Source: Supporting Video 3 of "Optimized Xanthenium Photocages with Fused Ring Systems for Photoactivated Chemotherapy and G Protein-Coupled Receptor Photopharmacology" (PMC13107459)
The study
The authors make light-removable protecting groups (photocages) and attach them to bioactive molecules, including WAY-161503 (WY), an agonist of the serotonin 5-HT2C receptor, a Gq-coupled receptor.

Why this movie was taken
It tests a caged agonist, X600H-WY (5 µM), on live HEK293T cells transiently expressing 5-HT2C receptors. Cells are loaded with the calcium indicator Fluo-4 (excited at 488 nm, detected at 500–540 nm; brighter when calcium rises), shown in a false-colour scale that appears to run from dark blue (low) to yellow (high). Laser scanning confocal microscope, single panel. Predefined points were irradiated at full laser power for 0.5 s each, first at 552 nm, then at 638 nm; arrows mark the points, coloured by laser (green, 552 nm; red, 638 nm). Printed labels read "before uncaging" and "after uncaging". Playback is 25x; frame interval not stated. Scale bar probably 50 µm, as in the related figure.

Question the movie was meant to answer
Does the Fluo-4 signal change after irradiation at either point, and if so when and in which cells?

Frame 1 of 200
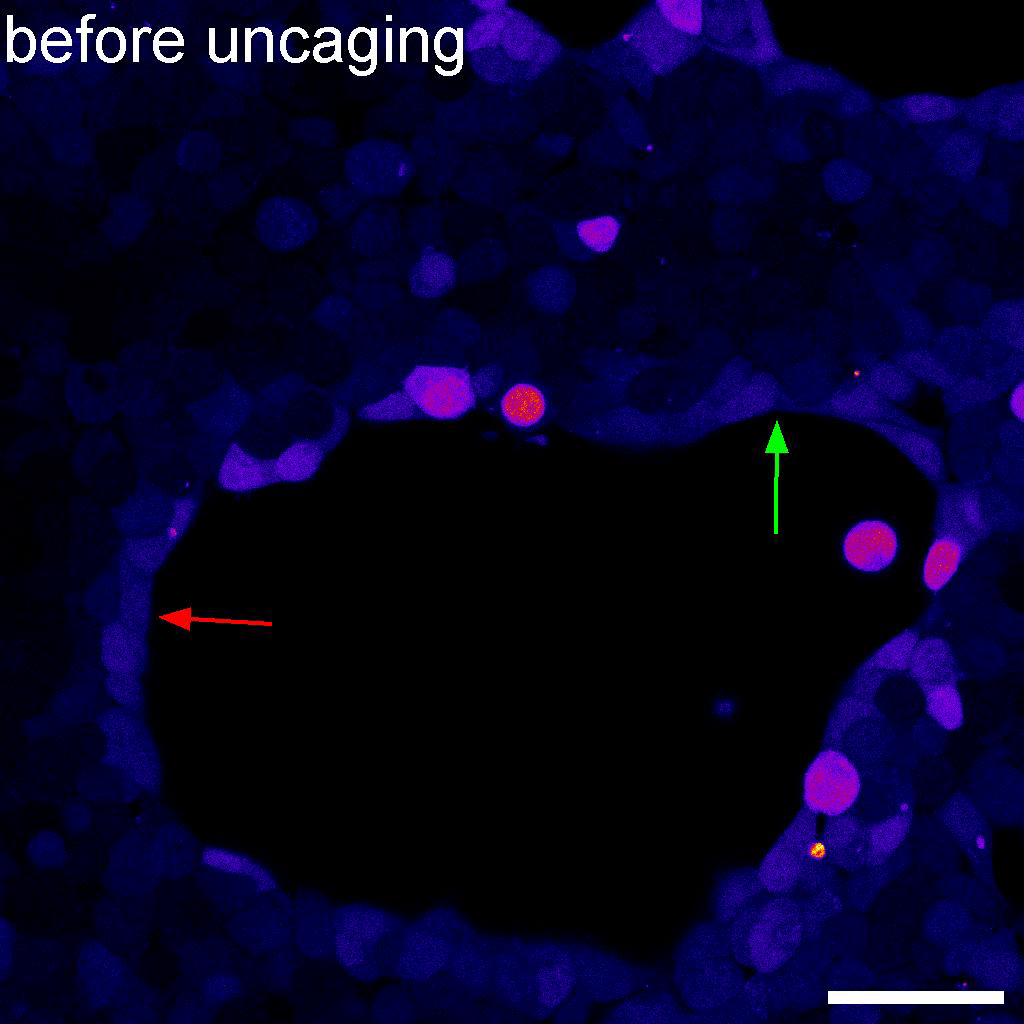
HEK293T cells form a crowded sheet around a cell-free gap, and both irradiation points lie on the sheet's edge, where cells meet open medium. Some cells, an unknown fraction because transfection is transient, carry 5-HT2C receptors. When agonist binds, the receptor activates Gq, and phospholipase C-β makes IP3, which opens IP3 receptors on the endoplasmic reticulum. The released calcium binds Fluo-4 in the cytosol, and pumps later return it to the store or export it. The photocage should keep WY from activating the receptor until light cleaves it. The experiment asks whether a 552 nm pulse, then a 638 nm pulse, frees enough agonist locally to trigger this cascade, and how far the response reaches.

The sheet now appears to be at rest. Fluo-4 is dim in most cells, including those at both target points, so there is no sign of widespread activation by the caged compound, though one frame cannot exclude brief or earlier responses. A few cells are already bright, several of them round and one apparently detached in the gap. These are probably stressed or dying cells with high calcium, or cells that took up more dye; Fluo-4 intensity alone cannot separate the two. They make poor evidence for receptor signalling unless they change after a pulse.

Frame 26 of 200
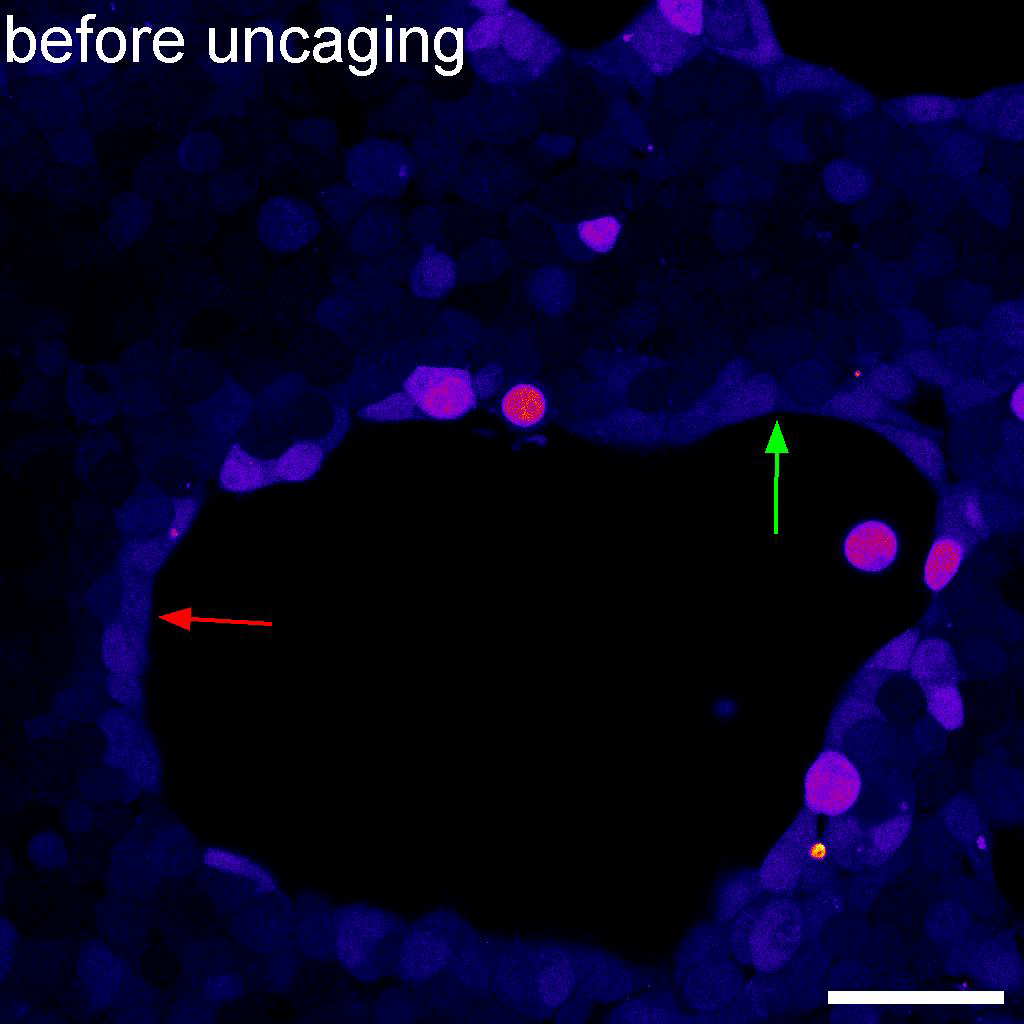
Both target cells stay at rest, with flat Fluo-4, and no wave passes between neighbours. If X600H-WY is already in the bath, as the design implies, the cage is keeping WY from driving 5-HT2C receptors there hard enough to release stored calcium. Repeated 488 nm scanning also frees too little agonist to raise calcium in them. Silence alone cannot show which cells carry the receptor, since a cell without it would look the same.

The rest of the sheet is not wholly silent. One rounded cell deep in the sheet, far from both targets, brightens by roughly a third while its neighbours do not follow, and a cell nearby slowly dims. These are probably slow spontaneous calcium changes, though cells shifting through the focal plane could look similar. The bright round cells change little, which argues against ongoing oscillations and fits lasting calcium overload or heavy dye loading. Because single cells change without a pulse, a later rise counts as evidence only if it is abrupt and tied to a target in place and time.

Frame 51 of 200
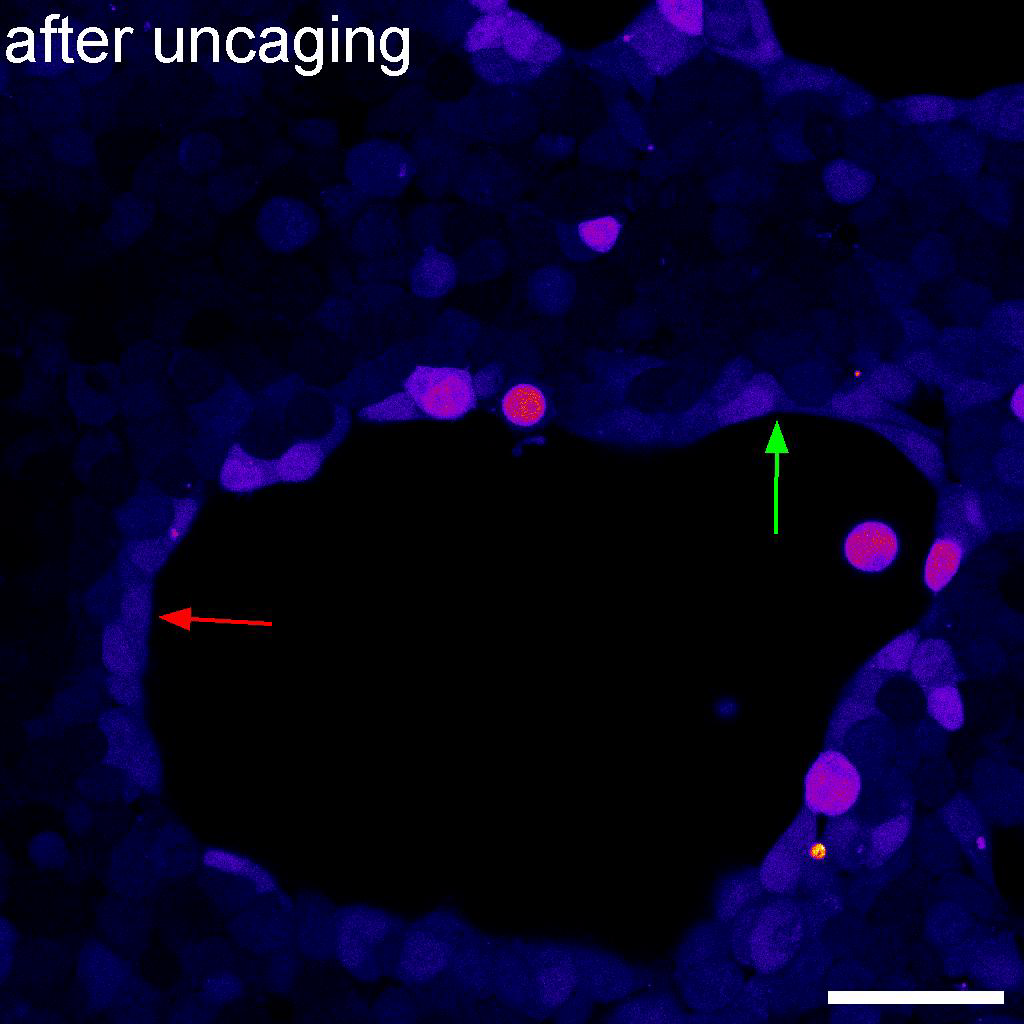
Calcium begins to rise in both target cells together. Fluo-4 stays flat in each through the rest of the baseline, then steps up in the first frame labelled "after uncaging", by about a third in the 552 nm cell and by nearly a fifth in the 638 nm cell. The place and timing fit light cleaving X600H-WY at each point, with freed WY activating 5-HT2C receptors and IP3 beginning to empty the endoplasmic reticulum. The targets lie roughly 180 µm apart if the scale bar is 50 µm, so one cell's response can hardly have spread to the other. The frames do not separate the two pulses, so their order cannot be read from the onsets.

These steps are small and seen at one time point. A full-power pulse could also let calcium in by damaging the membrane, or release it through heat or photo-oxidation, and this movie has no light-only control. The cells beside the targets have not stepped up, so WY may not have reached them, or they may lack receptor. Elsewhere, before the pulses, a cell on the sheet's outer edge and a few others brighten slowly, which shows that calcium can also drift upward without a pulse here.

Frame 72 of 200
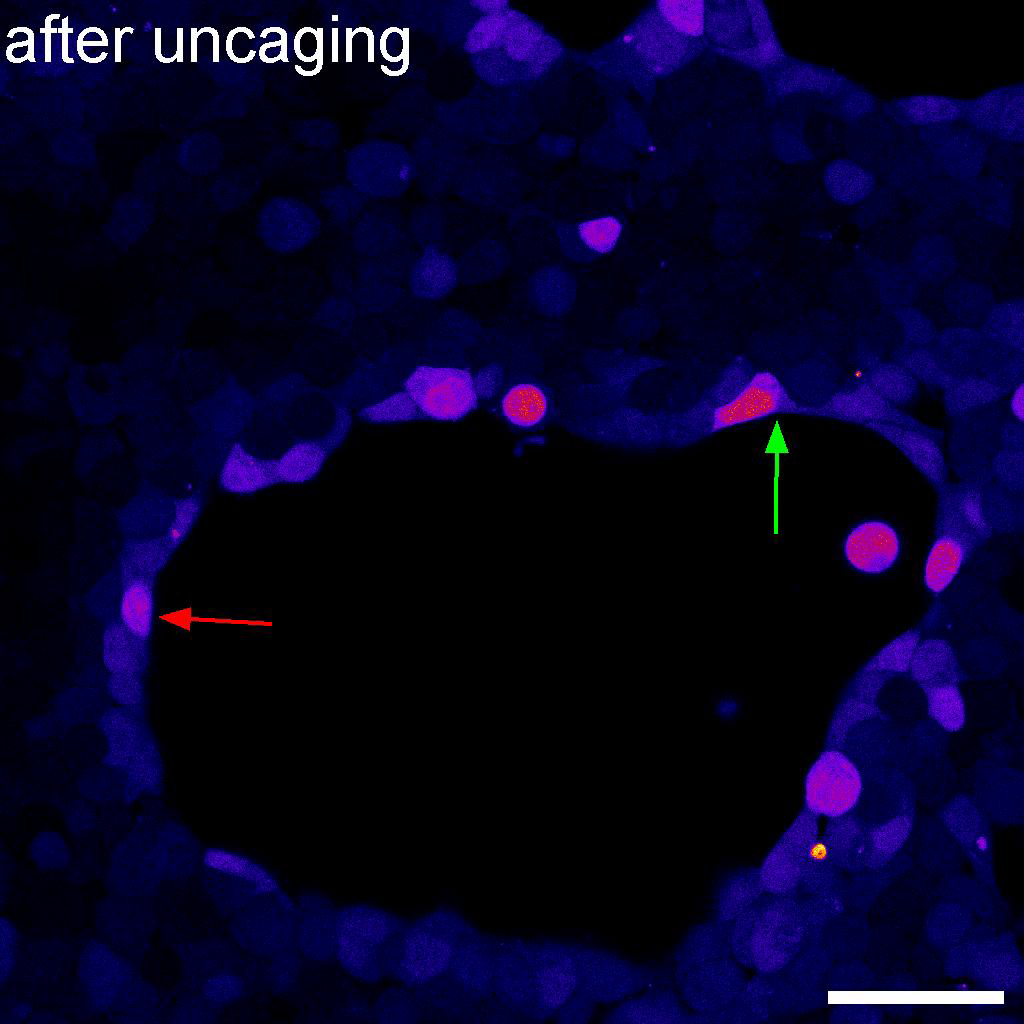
The calcium response is now strong at both targets. Fluo-4 climbs steeply from the same frame in both cells, passes half of its rise at about frames 58 to 60 and levels off by about frame 70, reaching roughly four times rest in the 552 nm cell and three times in the 638 nm cell. Light of either wavelength is followed by a local response, as expected if both cleave X600H-WY. The two rises run together, so they carry no trace of the pulse order.

Neither cell recovers yet, so calcium supply is at least matching removal by pumps. Freed WY could sustain this through continued IP3-driven release and store-operated entry. A rise this gradual also fits calcium leaking through light-damaged membrane.

The next cell along the edge from the 552 nm target, about 20 to 25 µm away, brightens by about a fifth, much faster than its earlier drift. That could be a weak response to diffusing WY or a signal passed from the target cell. Other adjoining cells rise only slightly, several continuing a slow drift that began before the pulses, and no wave crosses the sheet. Most neighbours may receive too little WY or lack receptor.

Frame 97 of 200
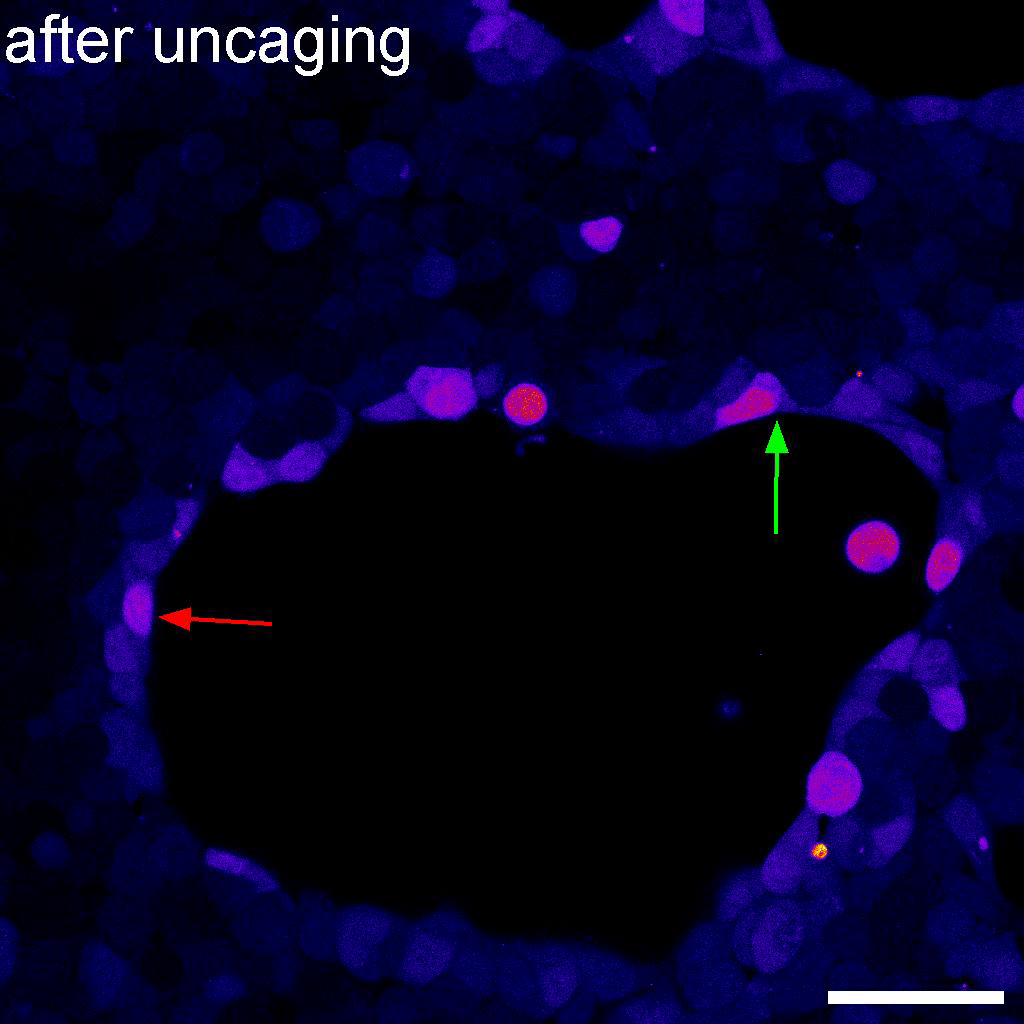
The 552 nm target cell has begun to recover. Its Fluo-4 signal falls soon after its peak and has lost about a quarter of its rise, so calcium removal now outpaces supply. Probably SERCA pumps are refilling the endoplasmic reticulum and plasma-membrane pumps are exporting calcium, while freed WY disperses or 5-HT2C signalling desensitizes. The 638 nm target cell keeps about nine tenths of its smaller rise.

The bright round cells change little, so field-wide bleaching does not explain the fall. The decline weakens the idea of a steadily worsening membrane leak, but does not exclude damage: a wound that reseals would also allow recovery, and a leaky cell could lose dye.

Calcium also changes next to both targets. The dim cell directly behind the 638 nm target, flat until now, brightens by about 40 per cent. At the back of the cell next along the edge from the 552 nm target, a part only about 5 µm across flares abruptly to more than twice its resting level at the end of the interval. Late, weak doses of diffusing WY or a signal from the target cells could cause both, but spontaneous activity could too, since cells far from the targets also change on their own. No wave spreads.

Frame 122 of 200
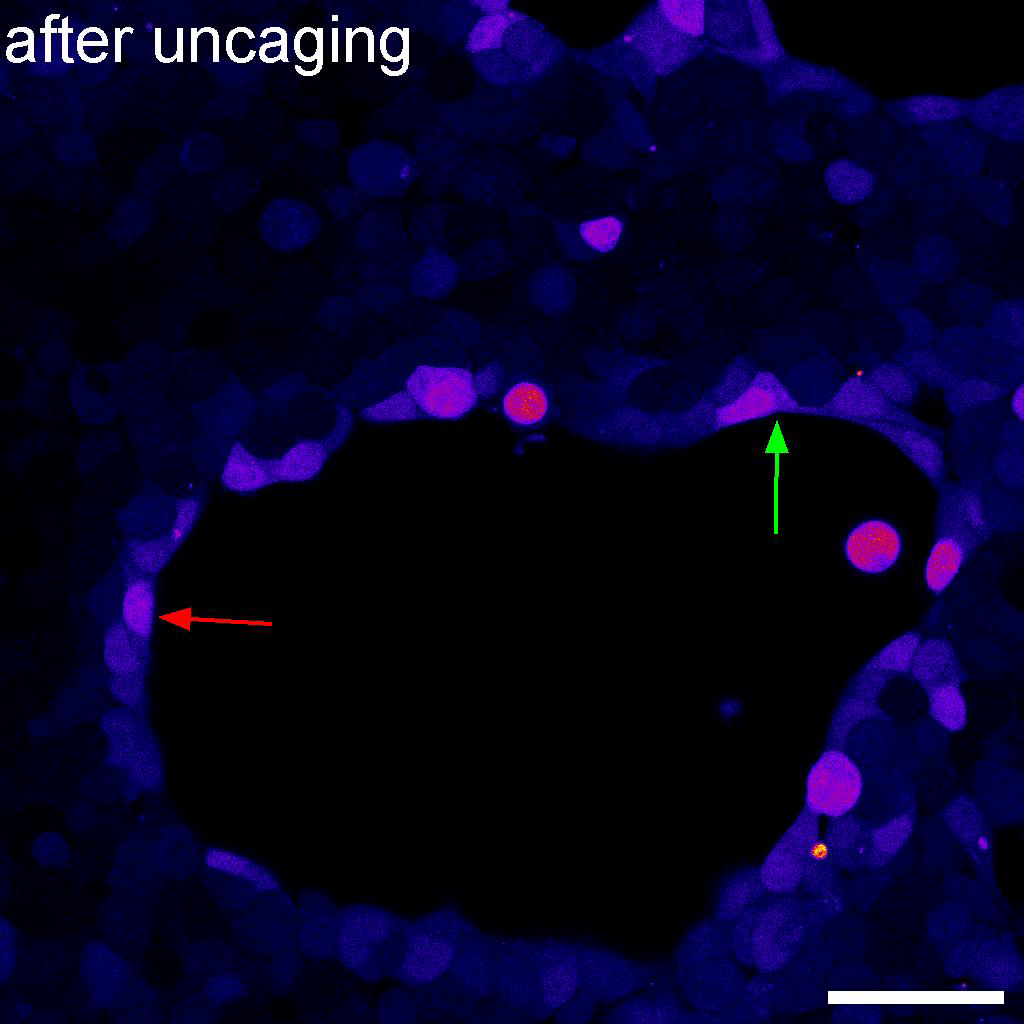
Both target cells are now clearing calcium. The 552 nm cell's Fluo-4 signal falls steadily and without rebound, ending with about half of its rise. The 638 nm cell holds its plateau until about frame 115, then turns down and has lost about a fifth of its rise by the end. Falling IP3 as freed WY disperses, or receptor desensitization, could explain this, with SERCA and plasma-membrane pumps doing the clearing. The 638 nm cell's longer plateau may reflect slower clearance or longer supply; one cell per wavelength cannot tie that to the laser. The bright round cells do not dim alike, so bleaching is not the main cause. An unrepaired leak becomes less likely, but a resealed wound or dye loss remains possible.

The flare in the small part of the cell beside the 552 nm target peaks near frame 110 at more than three times rest, then fades by about half of that rise. Its abrupt start and slower decay look like a true calcium transient, confined to that part. The cell behind the 638 nm target returns to its resting level, so its first rise was a transient as well. Diffusing WY could drive both, but so could spontaneous activity. No wave crosses the sheet.

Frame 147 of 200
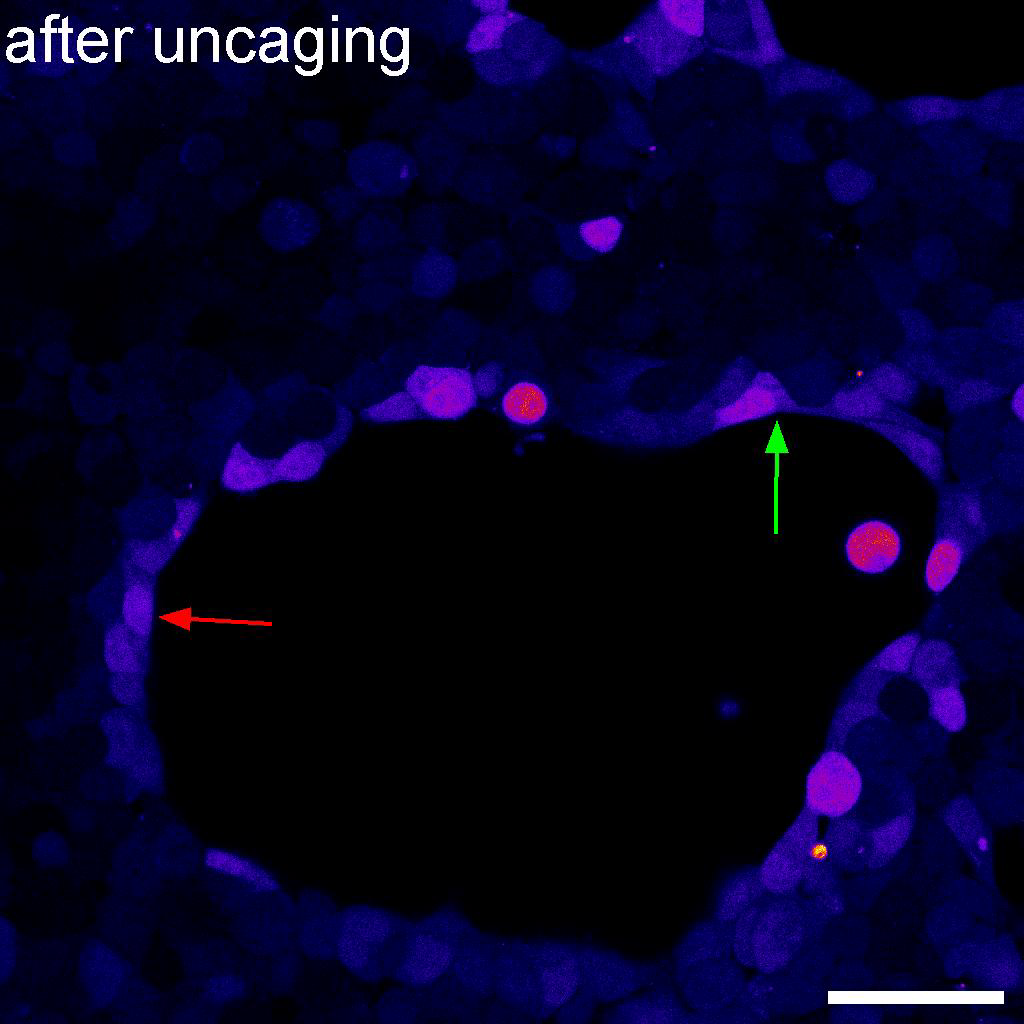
The 638 nm target cell keeps clearing calcium while the 552 nm cell pauses. The 638 nm cell dims steadily and ends with about half of its rise. The 552 nm cell falls a little further, then creeps up slightly and ends close to where it began, also with about half of its rise remaining. That pause could mean that pumps and a residual supply, perhaps weak IP3 signalling or a small leak, have come into near balance, but the kinetics cannot separate these.

Recovery in the 638 nm cell suits a brief pulse of freed WY that disperses, or receptors that desensitize. It also makes a lasting membrane leak less likely there, although a resealed wound or dye loss would look similar. The bright round cells barely change, so bleaching is not the main cause.

Beside the 552 nm target, the small flaring part of the neighbouring cell is back at rest by about frame 145. Behind the 638 nm target, the dim cell brightens a second time by up to about 40 per cent. Repeated rises like these resemble slow calcium oscillations, which weak Gq signalling can drive, but this one cell could also be spontaneously active. No wave appears.

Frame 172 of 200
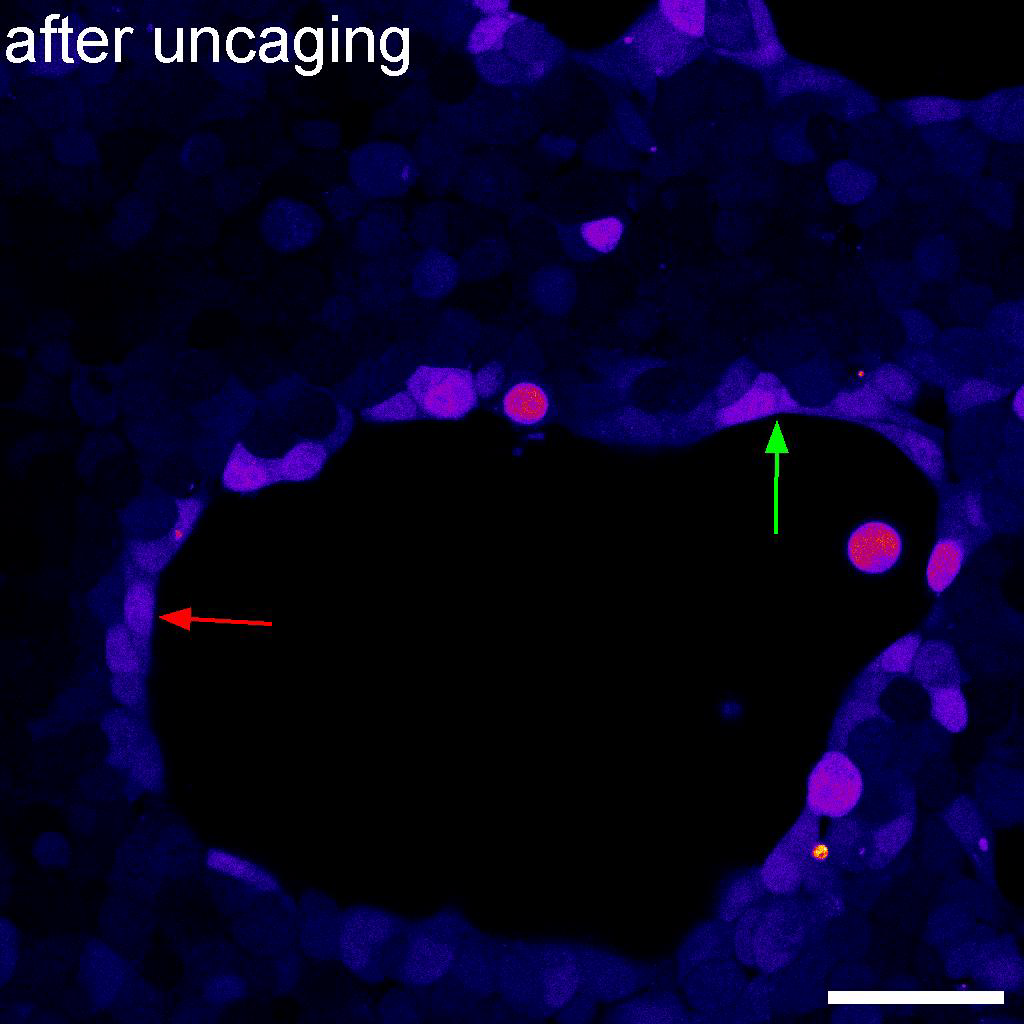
Both target cells are clearing calcium only slowly now. The 552 nm cell loses a little more Fluo-4 signal and remains clearly brighter than the cells beside it. The 638 nm cell dims slightly. Each still keeps more than two fifths of its rise, about twice its own resting level, so neither has fully recovered; the 638 nm cell looks closer to its neighbours partly because they have slowly brightened. SERCA and plasma-membrane pumps may be approaching balance with a residual supply. That supply could be weak ongoing IP3 signalling or incomplete repair after light damage.

Neither target rises again, so these two cells show no oscillations of the kind Gq-coupled receptors can drive in other cells. That fits a single, fading dose of WY or desensitized receptors, but also a resealing wound. The dim cell behind the 638 nm target stays somewhat above its resting level. A few other edge cells brighten by a tenth or more, including a group well along the edge from the 638 nm target. These slow rises have no common start or spreading front, so they look more like independent calcium changes or slight focal shifts than delayed agonist spread.

